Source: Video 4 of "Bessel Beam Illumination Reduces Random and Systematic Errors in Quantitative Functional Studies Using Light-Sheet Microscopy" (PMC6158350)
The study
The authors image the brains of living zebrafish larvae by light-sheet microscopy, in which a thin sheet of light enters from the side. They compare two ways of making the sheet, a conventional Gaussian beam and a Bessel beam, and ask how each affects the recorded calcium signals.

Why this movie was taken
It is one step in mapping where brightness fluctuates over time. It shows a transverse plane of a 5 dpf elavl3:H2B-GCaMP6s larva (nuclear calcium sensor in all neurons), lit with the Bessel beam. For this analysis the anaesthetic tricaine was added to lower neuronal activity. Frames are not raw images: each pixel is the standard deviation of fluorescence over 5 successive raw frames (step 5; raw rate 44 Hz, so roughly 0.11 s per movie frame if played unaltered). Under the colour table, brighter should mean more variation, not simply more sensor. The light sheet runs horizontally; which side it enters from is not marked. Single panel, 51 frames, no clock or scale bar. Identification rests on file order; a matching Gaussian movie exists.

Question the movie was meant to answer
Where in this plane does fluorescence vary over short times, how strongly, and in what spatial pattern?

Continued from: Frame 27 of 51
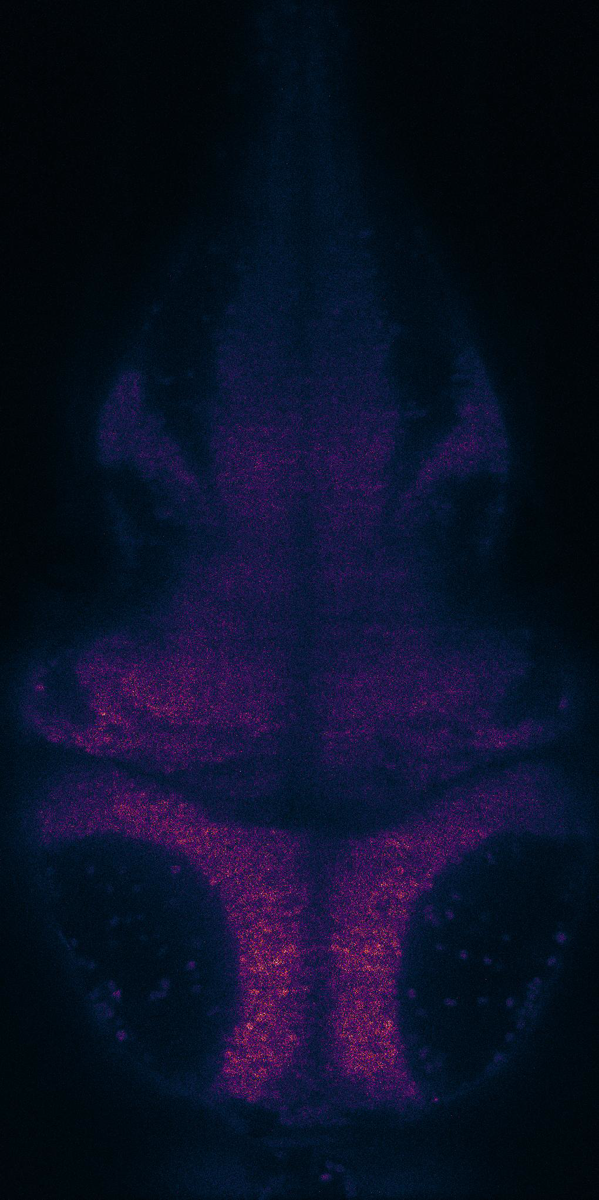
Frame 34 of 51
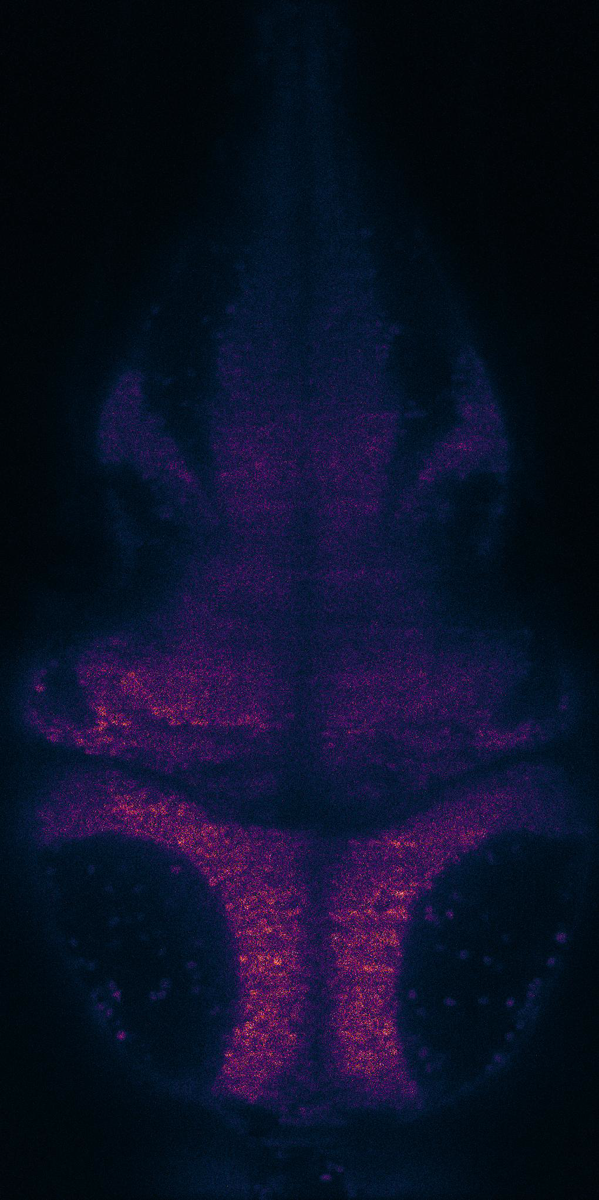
A blood cell probably passes first, and then the light over the whole plane changes. A clear slanted streak advances along the outer edge of one tectum, and the isolated neuropil neuron brightens as it draws level. The neuron stays about 50% brighter for some 0.3 s in the raw recording before fading over about 0.1 s, matching the body, which slows there. Standard deviation shows this only modestly because the plateau is steady.

Tectal variation then weakens over a few maps and builds again as thin rows of periventricular neurons, many nearer the cerebellum than earlier bands. Several rows have counterparts across the midline, and they are part of stripes that drift forward. In this last map the hindbrain, cerebellum, tecta and spinal cord also brighten together by about 3–4%. A common change in light explains that breadth, while the drifting stripes still suit cells moving in vessels. The tissue itself does not shift measurably in this plane.

A sharp cerebellar row rises with them on the usually stronger side and continues faintly across the midline, so such streaks are not strictly one-sided; the opposite side is dimmer.

The hindbrain spot flared during the tectal decline and has faded now, supporting a separate light path.

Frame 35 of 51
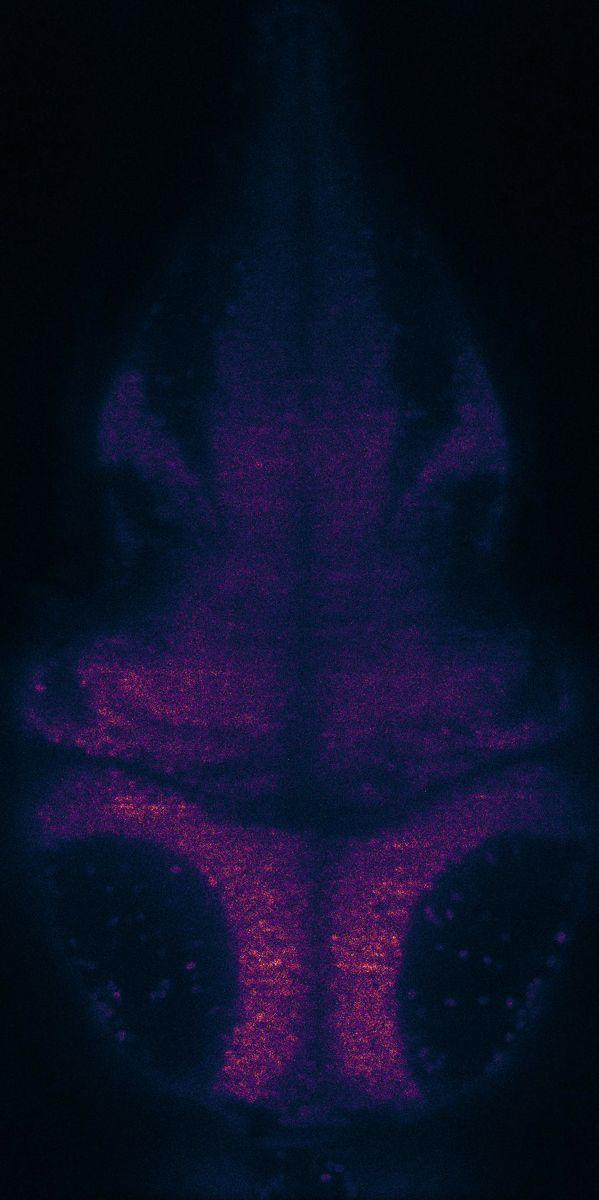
The surge is breaking up unevenly: over about a tenth of a second, several thin rows of periventricular neurons in the posterior tecta weaken, while variation concentrates in a band farther forward at nearly matching levels in both. The isolated neuropil neuron, dim during the surge's onset, rises in line with this band, from about 20% to nearly 50% above its usual brightness in the raw recording. Neuron and paired rows together again favour one deflection of the light over independent nuclear calcium responses. No body is visible at the tectum's outer edge this time, so if a blood cell is responsible it probably runs outside this plane.

Meanwhile the sharp cerebellar row disappears, but posterolateral tectal neurons on that side form a clearer streak at about the level where they were already elevated. These differing time courses, in tissue that does not shift measurably, suit several local light paths. Local firing remains possible, since a drop in standard deviation need not mean calcium has fallen.

The hindbrain spot recovers slightly within a weak band, too little to mark a new event.

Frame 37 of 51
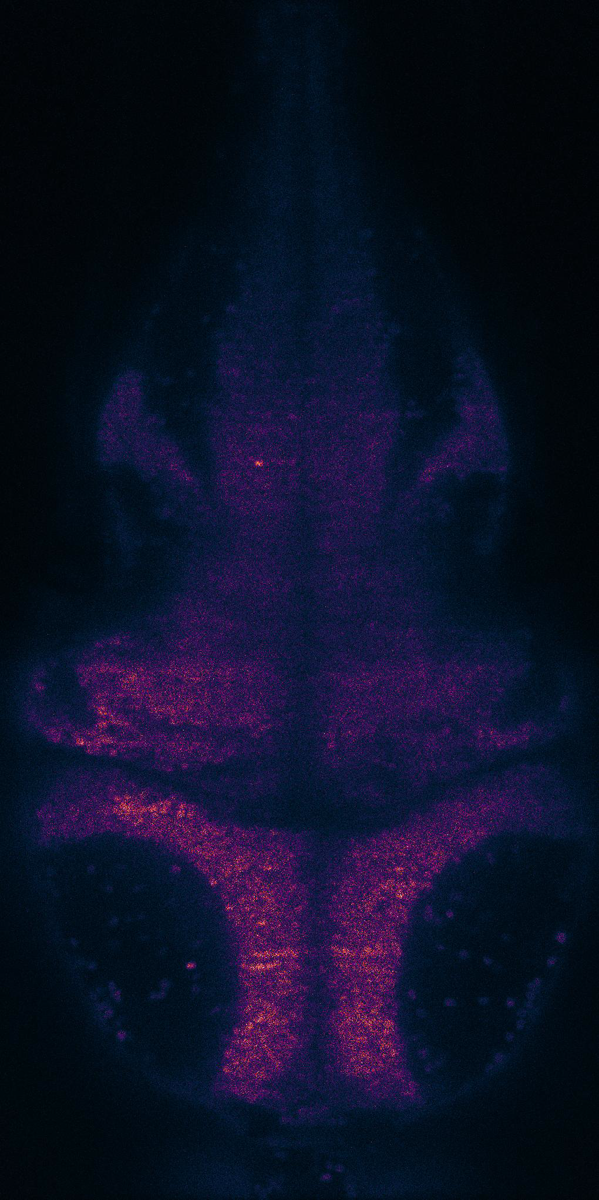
The disturbance dips, then several brain regions brighten together. The posterolateral tectal neurons lose their streak and the cerebellum weakens on the same side. About 0.1 s later both recover, the tectal cluster more strongly than before. In the raw recording the hindbrain, cerebellum, tecta and spinal cord all step up by about 3–6% within two or three raw frames, the posterolateral tectum most. A step that reaches the whole plane at once is a change in the delivered light, rather than local firing or cells in one vessel.

The tecta carry a narrower disturbance as well. The isolated neuropil neuron varies during the dip, in line with a band in the opposite tectum, because it is dimming again. It then brightens by about 50% as two thin rows of periventricular neurons sharpen in its own tectum, one level with it and one about a nucleus or two farther back. Only the rear row has a clear counterpart across the midline, so separate beam deflections fit better than a single cell drifting forward.

The hindbrain spot flares with the common step but rises by about 13%, several times more than its surroundings, so it probably lies in a focused light path of its own; a calcium change is not excluded.

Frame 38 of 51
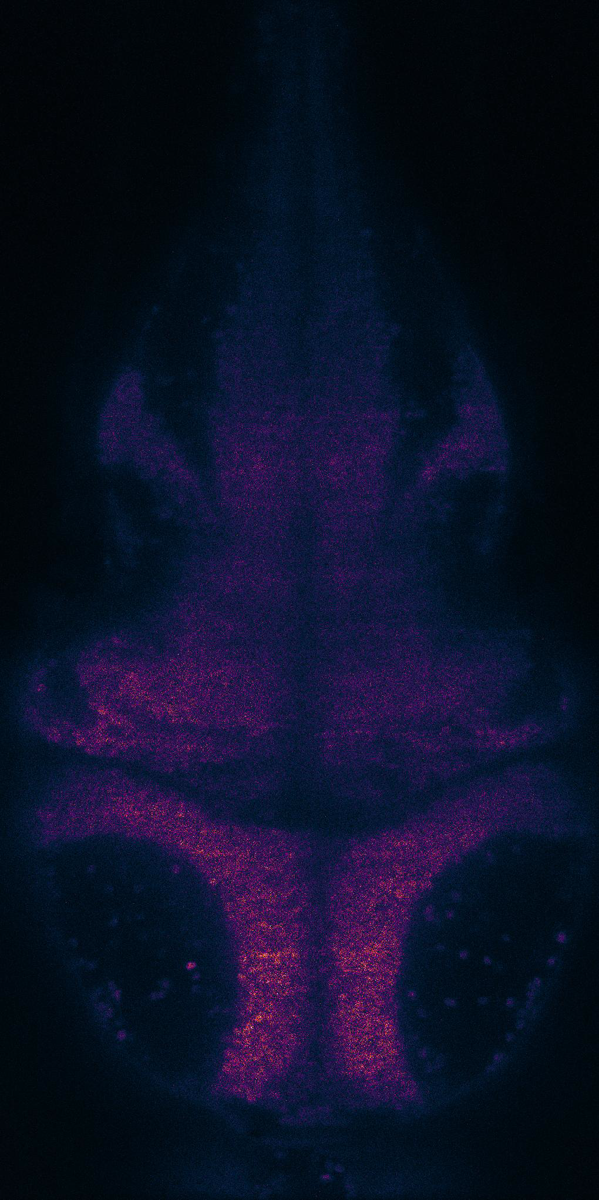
The joint surge stops changing almost everywhere within about 0.1 s, but it has not reversed. In the raw recording the hindbrain, cerebellum and tecta remain 1–3% brighter than usual through this map and decline only slowly, so their low variation means that the light has steadied, not that calcium has cleared. The posterolateral tectal cluster and the cerebellar streak on the same side disappear for that reason or have partly fallen back. The hindbrain spot, by contrast, drops most of the way to its usual brightness at once, which is too quick for nuclear calcium.

The tecta quieten less evenly. Of the two thin rows of periventricular neurons, the front one fades while the rear one persists, shorter and at the same level, with a more diffuse counterpart across the midline. The isolated neuropil neuron stays about 50% brighter for most of the map and then falls sharply, and that fall is what keeps its variation high after the row level with it has gone. A plateau of about 0.1 s with quick edges fits a deflection held on one well-separated nucleus better than a nuclear calcium response.

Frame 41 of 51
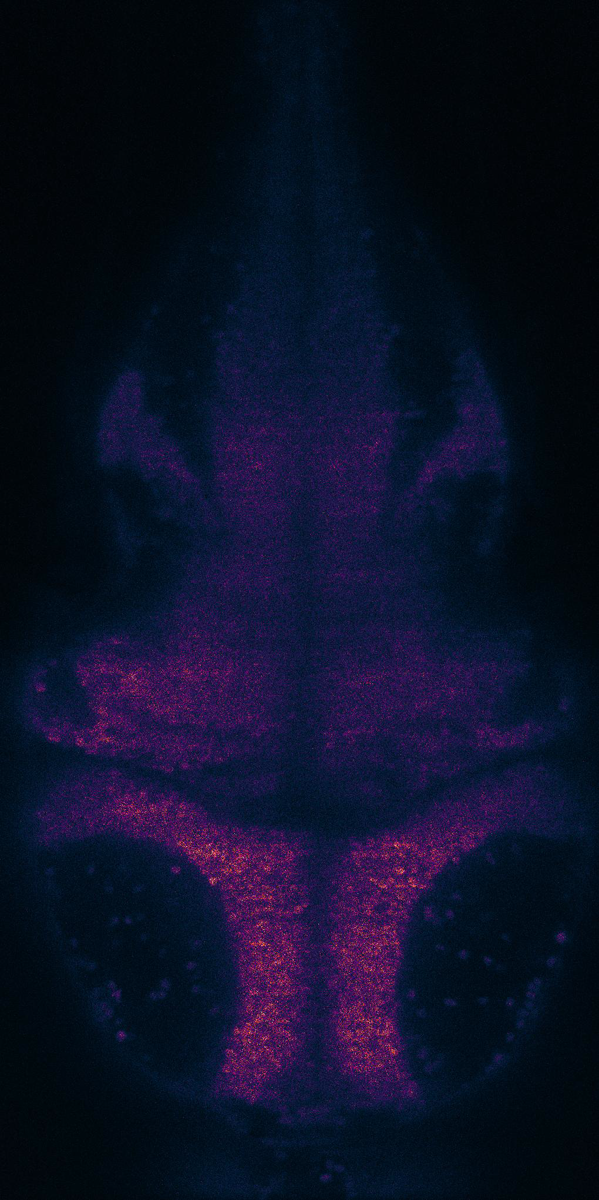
The tecta fall nearly quiet, then are disturbed again from a different place. Within about 0.1 s the rear row of periventricular neurons dissolves and the isolated neuropil neuron loses its elevation. In the raw recording its brightness is back to its usual level and stays there, so it carries no sustained calcium rise.

Variation then builds over roughly 0.2 s in the posterior tecta, nearest the cerebellum, as short rows and clusters of nuclei at similar levels on both sides. During the last map the light over the whole plane falls by about 4–5%, in hindbrain and spinal cord as well as tectum, which explains the clusters on both sides without tissue movement or firing. Rows within them may mark deflections at this level too. A new faint body starts forward along the outer edge of the isolated neuron's tectum at about this time. The rise follows the last joint surge by about 0.45 s, but because that surge was also a change over the whole plane, the interval says little about blood flow.

Meanwhile, a few lateral cerebellar nuclei rise slightly on the stronger side and subside.

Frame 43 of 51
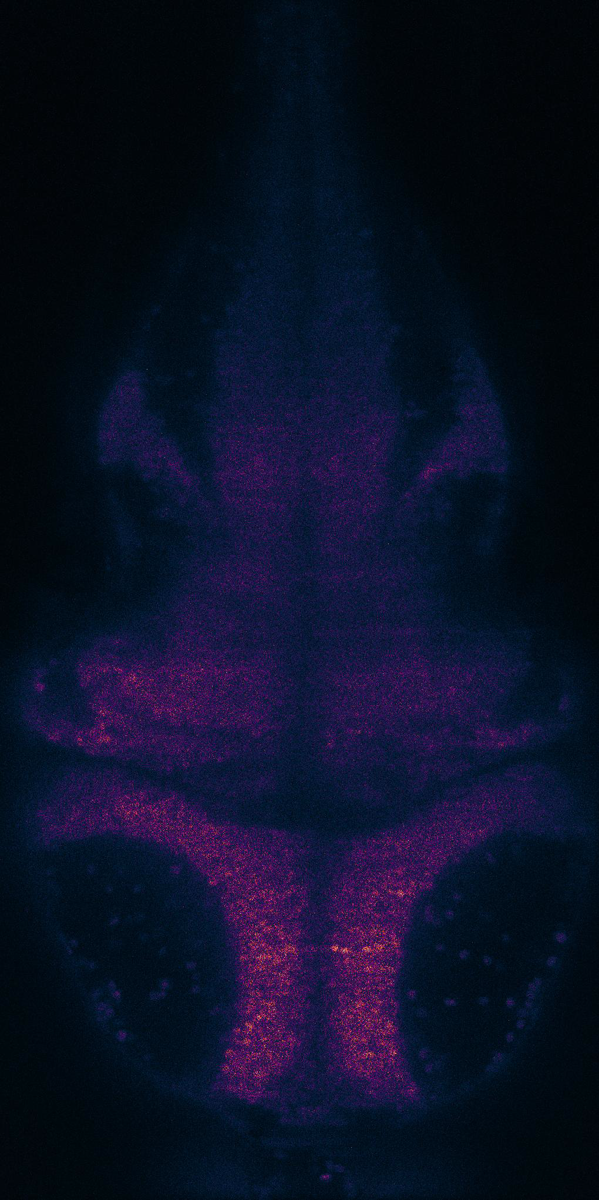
The disturbance in the posterior tecta breaks up within about 0.1 s and is replaced by narrower ones. A thin row of periventricular neurons flares mainly in one tectum, well forward of those clusters, while a fainter line several nuclei behind it crosses the midline. One map later the front row is gone and the rear line has sharpened at the same level, now strongest in the opposite tectum. Because that line was already present, this looks like two deflections overlapping rather than one blood cell drifting backward. A faint body moving forward along the outer edge of one tectum is nearly level with the rear line, so it may be the cell behind that line; nothing similar marks the front row.

The faint continuation across the nucleus-poor midline again suggests unsteady light, with well-labelled nuclei reporting it most strongly. Beam direction alone cannot explain why the favoured side switches; the deflections probably start or recover at different points along the path. Co-active neurons remain possible, but would not readily form so straight a row.

Posterolateral tectal neurons dip on one side, repeating their earlier quick reversals.

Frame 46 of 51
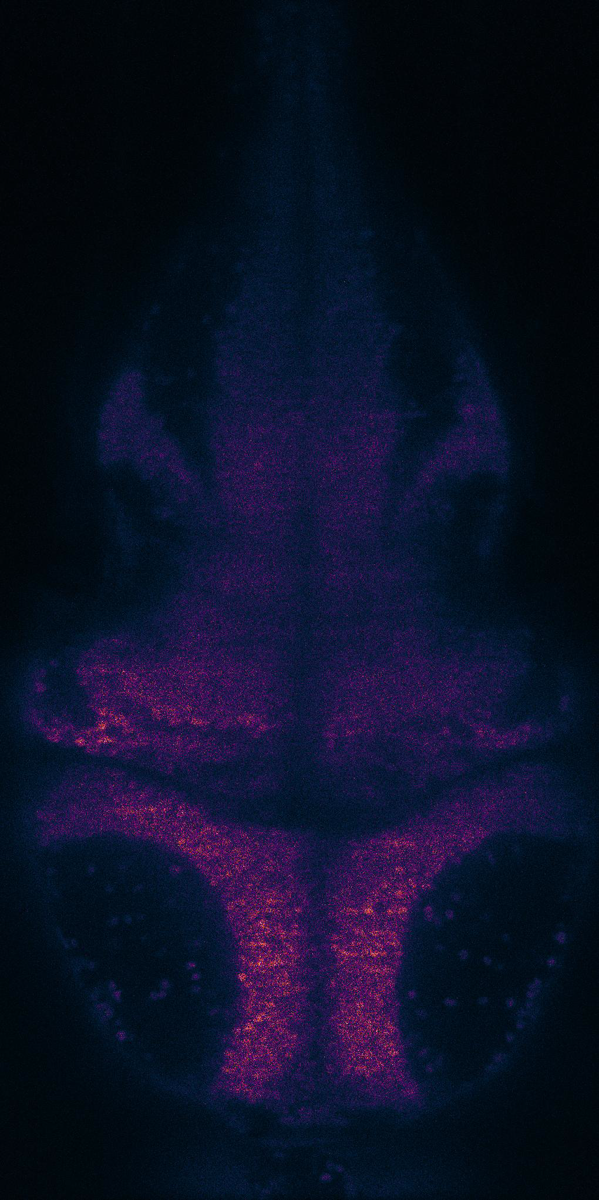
The tecta receive another strong, brief disturbance as a blood cell probably passes. The line across the midline vanishes within about 0.1 s, and a faint pair of rows appears a nucleus or two farther forward while posterolateral tectal neurons flare on one side. One map later those rows sharpen in the periventricular neurons of both tecta, several nuclei just behind them brighten or dim, and the isolated neuropil neuron flares in line, rising by about half. A body advancing along the outer edge of its tectum reaches its level at that moment, as in earlier passages. The neuron is back near its usual brightness in the next map and the rows break into weaker stripes, so slow nuclear calcium fits poorly. A second body now follows the first along the same edge, only a few nuclei behind, so cells arrive at uneven intervals rather than one per heartbeat.

As the tecta weaken, lateral cerebellar nuclei on the stronger side rise with a thin row reaching toward the midline, faintly matched opposite. The light over the whole plane, which had dimmed by several percent, is recovering in this map, which may explain the cerebellar rise without any pulse travelling from the tecta.

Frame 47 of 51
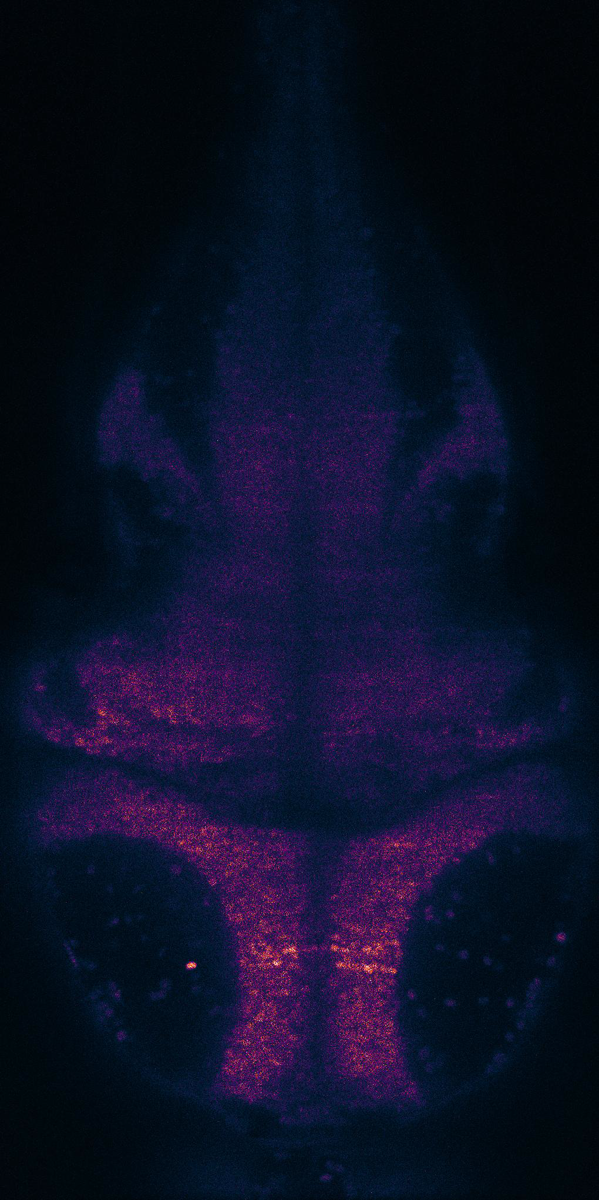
A strong deflection now strikes the tecta, and its source is visible. Within about 0.1 s, two rows of periventricular neurons flare on both sides of the midline, one just behind the other, and the rear row continues across the midline. The isolated neuropil neuron flares in line with the front row, rising by about 70% after dimming only one map ago, a reversal too quick for nuclear calcium.

At the outer edge of the isolated neuron's tectum, nearly level with the rows, a short slanted, beaded streak appears. In the raw recording it is a single elongated body, slightly longer than a nucleus, that moves forward along this edge by about half a nucleus per raw frame; each bead is one position. Travel along a fixed curved path, where earlier bodies also passed, suits a blood cell in a vessel and rules out a jittering nucleus. The rows spread slightly apart in the opposite tectum, as light scattered upstream might do, which would place the light's entry on the streak's side, though this is not marked.

The flare follows the last by about 0.2 s, too soon for one cell per heartbeat. The thin cerebellar row weakens meanwhile.

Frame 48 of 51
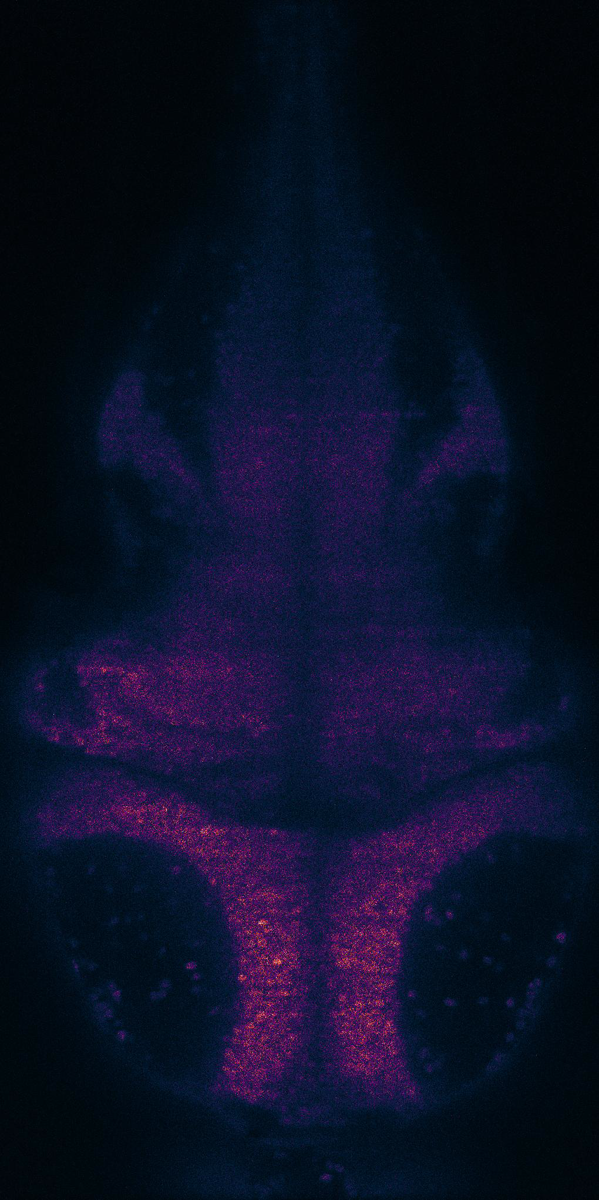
Both tecta stop fluctuating within about 0.1 s, but the blood cell has not quite left. The two rows of periventricular neurons dissolve into diffuse variation and the line across the midline disappears. The isolated neuropil neuron varies little more than its neighbours, yet in the raw recording it stays about 45% brighter than usual throughout this map: its variation has dropped because it has reached a plateau, not because it has dimmed.

The beaded streak at that tectum's outer edge has shortened to a spot near its front end. The moving body is still there, slowing and fading just ahead of the neuron's level, so a lingering deflection would explain why the neuron remains bright. This also shows how little standard deviation alone says about calcium: a held nuclear signal and a held change in light look equally quiet.

A few periventricular nuclei in the same tectum still stand out, one where the front row had been and another several nuclei behind. With no matching row opposite, these could be strongly labelled cells, residual flicker or low-level activity.

The cerebellar row reaching toward the midline fades, while a short lateral streak and a faint hindbrain line appear, probably local flicker in separate light paths.

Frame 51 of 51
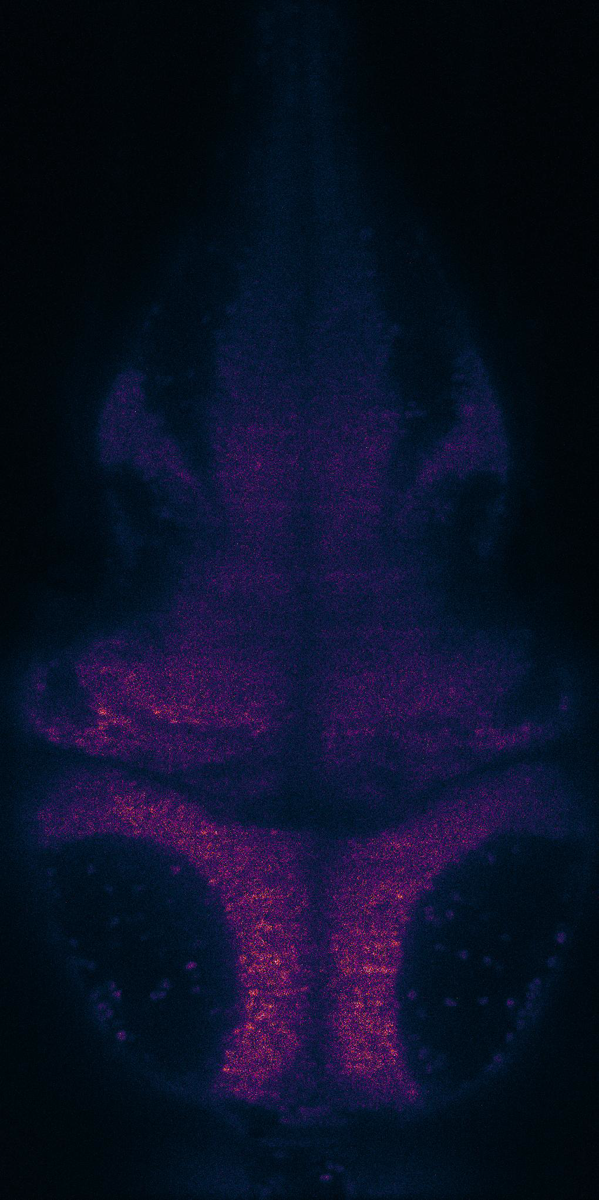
The isolated neuropil neuron changes twice in quick succession. It first dims as the moving body disappears from the tectum's outer edge, which registers as variation, and one map later it brightens again. Few periventricular neurons vary with the dimming; a short row then appears level with it in its own tectum, and by now a row at nearly its level sharpens in the opposite tectum. The neuron's variation is low in this last map although the raw recording shows it still about 60% bright, on a plateau, so neuron and rows remain linked. No body is visible at its level this time, so a cell outside the plane is the likelier cause; a brief response of its own cannot be excluded here, though earlier flares ended too fast for nuclear calcium.

Lateral cerebellar nuclei then rise on the stronger side, followed by a thin row toward the midline. This resembles an earlier sequence about 0.5 s before, but two repeats do not establish a pulse.

Across the movie, variation largely follows nuclear brightness, as photon noise would. Superimposed are light changes across the whole plane and narrow bands that drift forward with bodies moving along the tectal edge, which are probably blood cells. Neuronal firing is not needed to explain any of the main events.

